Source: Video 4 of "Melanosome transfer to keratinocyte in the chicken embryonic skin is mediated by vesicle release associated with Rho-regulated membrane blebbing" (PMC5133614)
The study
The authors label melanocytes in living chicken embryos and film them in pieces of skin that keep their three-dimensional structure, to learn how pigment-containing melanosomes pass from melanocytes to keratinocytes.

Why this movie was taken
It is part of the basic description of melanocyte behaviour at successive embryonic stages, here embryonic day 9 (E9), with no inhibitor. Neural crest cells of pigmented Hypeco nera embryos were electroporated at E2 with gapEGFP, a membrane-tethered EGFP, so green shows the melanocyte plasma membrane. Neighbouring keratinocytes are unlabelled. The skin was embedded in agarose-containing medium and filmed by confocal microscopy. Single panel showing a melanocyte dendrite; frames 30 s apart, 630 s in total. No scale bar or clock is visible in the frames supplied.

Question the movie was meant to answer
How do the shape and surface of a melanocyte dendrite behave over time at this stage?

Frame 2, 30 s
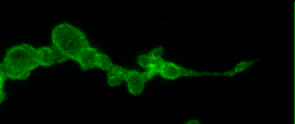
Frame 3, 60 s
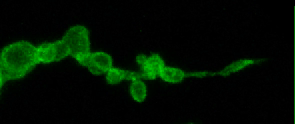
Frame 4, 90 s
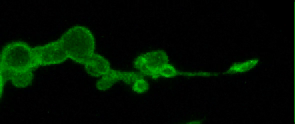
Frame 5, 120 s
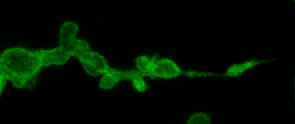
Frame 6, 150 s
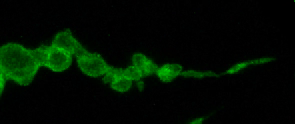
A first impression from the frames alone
One underside outlet is used for blebs again and again through the movie. Seen: a bleb stands at almost the same place beneath the shaft at 30-120 s (with a remnant at 150 s), slightly farther out at 240-270 s, and at the original place from 450 to 630 s. In the last spell it cycles: sphere (450 s), finger (510 s), broad triangle (540 s), stalked sphere (570 s), small folded lobe (600 s), large sphere (630 s). At 540 and 630 s the shaft enters and leaves the swelling on its upper side, so a side bleb can become an in-line swelling. The notes report site reuse only nearer the cell body and early in the movie. Inference: a lasting local weakness of cortex or membrane attachment, or a fixed gap between unseen keratinocytes, directs pressure here. A fixed outlet would matter for pigment delivery because the same keratinocyte would be offered blebs repeatedly.

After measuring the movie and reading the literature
Bubbles recur at one spot, perhaps by chance
On the one chick pigment-cell arm filmed, membrane bubbles came out of nearly the same point on the lower side in three bouts over ten minutes, but the stretch next to it was used at least as often and the repetition is no greater than chance would give.

E9 chick melanocyte dendrites are covered in blebs. The first reader saw one underside place used again and again and proposed a fixed outlet. The test that claim needs, clustering beyond chance, came out against it. With the last bout counted once, 3 of 7 strong bouts are at the site and 4 of 7 on the neighbouring stretch toward the cell body; with weaker bouts included, 3 of 10 against 7 of 10. Random placement gives p=0.11-0.83 across windows, thresholds and nulls. One earlier nearest-neighbour test gave 0.04, but only with the wide null. The test is weak: a site holding 4 of 8 bouts would be detected 21% of the time. Chance is sufficient; a real site is not excluded.

What is seen is recurrence in one dendrite. Bouts at 30-120 s, 240-330 s and 450-630 s have mean x=139.8, SD 3.1 px (about 0.5 um), independent of threshold. The underside empties at 210 s and nearly empties at 330 and 420 s. The middle bout is small and 5 px farther out. The last never empties, so sampling at 30 s cannot say whether it is one changing bleb or several. The side bleb becoming an in-line swelling at 540 and 630 s is visible.

The cause is untested. Before each bout the edge at the site is flat to faintly concave, but not the most concave point, and any place about to bulge would look so; late on it is a convex bend. Concave edges favour blebs in Dictyostelium (PMC5532237). By eye, Fig 2e suggests the movie is tissue-fixed to about 1 um early on, but dendrite and tissue scarcely move apart, so a weak cortex and a keratinocyte gap predict the same picture. Actin, ezrin or keratinocyte labels and z-stacks do not exist here. Repeated delivery to one keratinocyte is speculation: no release is seen at the site.

The source paper shows the first bleb of this very site in Fig 2e. Figs 1, 3 and 4 and Supplementary Fig S4 do not show later reuse, nor do the text passages read. None of five opened movies is an independent test: one is a re-encoding of this file, the others lack a comparable dendrite, and the E9 control movie was not opened. What remains new is two more bouts at a published bleb's position, not beyond chance.

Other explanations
1. Edge geometry (concave edge favours blebs, PMC5532237). Measured now: in the frame before each of the three bouts the edge at the site is flat to faintly concave, 25th-34th percentile of the shaft; three neighbouring onsets are 13th-30th. Weak support only: a place about to bulge is non-convex almost by definition, and the site is not the most concave point. Against: frames 18-22 it is the convex vertex of a bend. About 15%.
2. Lasting weakness of cortex or membrane attachment. For: tight position, regrowth before full retraction. Against: clustering test negative, neighbouring stretch used as often. Needs actin/ezrin label; cannot be run. About 12%.
3. Fixed gap between keratinocytes. For: by eye, Fig 2e brightfield and crop shift together suggest movie coordinates are tissue-fixed to about 1 um in the first 180 s; site does not follow the distal cluster (distance SD 5.2 px against site SD 3.1, r=-0.53). Against: no cell border resolved at the site; dendrite and tissue hardly move apart, so rivals 2 and 3 cannot be separated. Needs keratinocyte label. About 10%.
4. Projection: blebs from different points around the shaft overlap in one view. Needs z-stacks; cannot be run. About 3%, but could coexist with any of the above.

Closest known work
Nearest: PMC5133614 (source, opened): same dendrite and first bleb at this site; left as new is only two later bouts there, not above chance. PMC5532237 (opened): bleb sites in migrating Dictyostelium are non-random, favouring concave edges and low Talin; same site-selection question, but different cells, and no repeated use of one site in passages read. PMC9037949 (opened): myosin build-up and cortex degradation at nucleation, Dictyostelium; no repeated-site passage found. PMC4632591 (opened): retraction model; none found. PMC7461560 (opened): cultured melanocytes make melanosome-cluster globules at various dendrite sites; no bleb time course. PMC7588466 (abstract only): E-cadherin confines blebs to the front of zebrafish germ cells.

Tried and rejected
Lower-edge kymograph; peak detection, episode linking and random-placement nulls; nulls with last bout merged; planted-site power; threshold and cluster-position checks; edge curvature before onset, confounded; kink landmark for drift, noisy, x 210-230, no trend; s1.avi as replicate, rejected as the same movie; pre-drug blebs in s4.mov, by eye. Literature searches found no report of repeated bleb-site use in melanocytes.

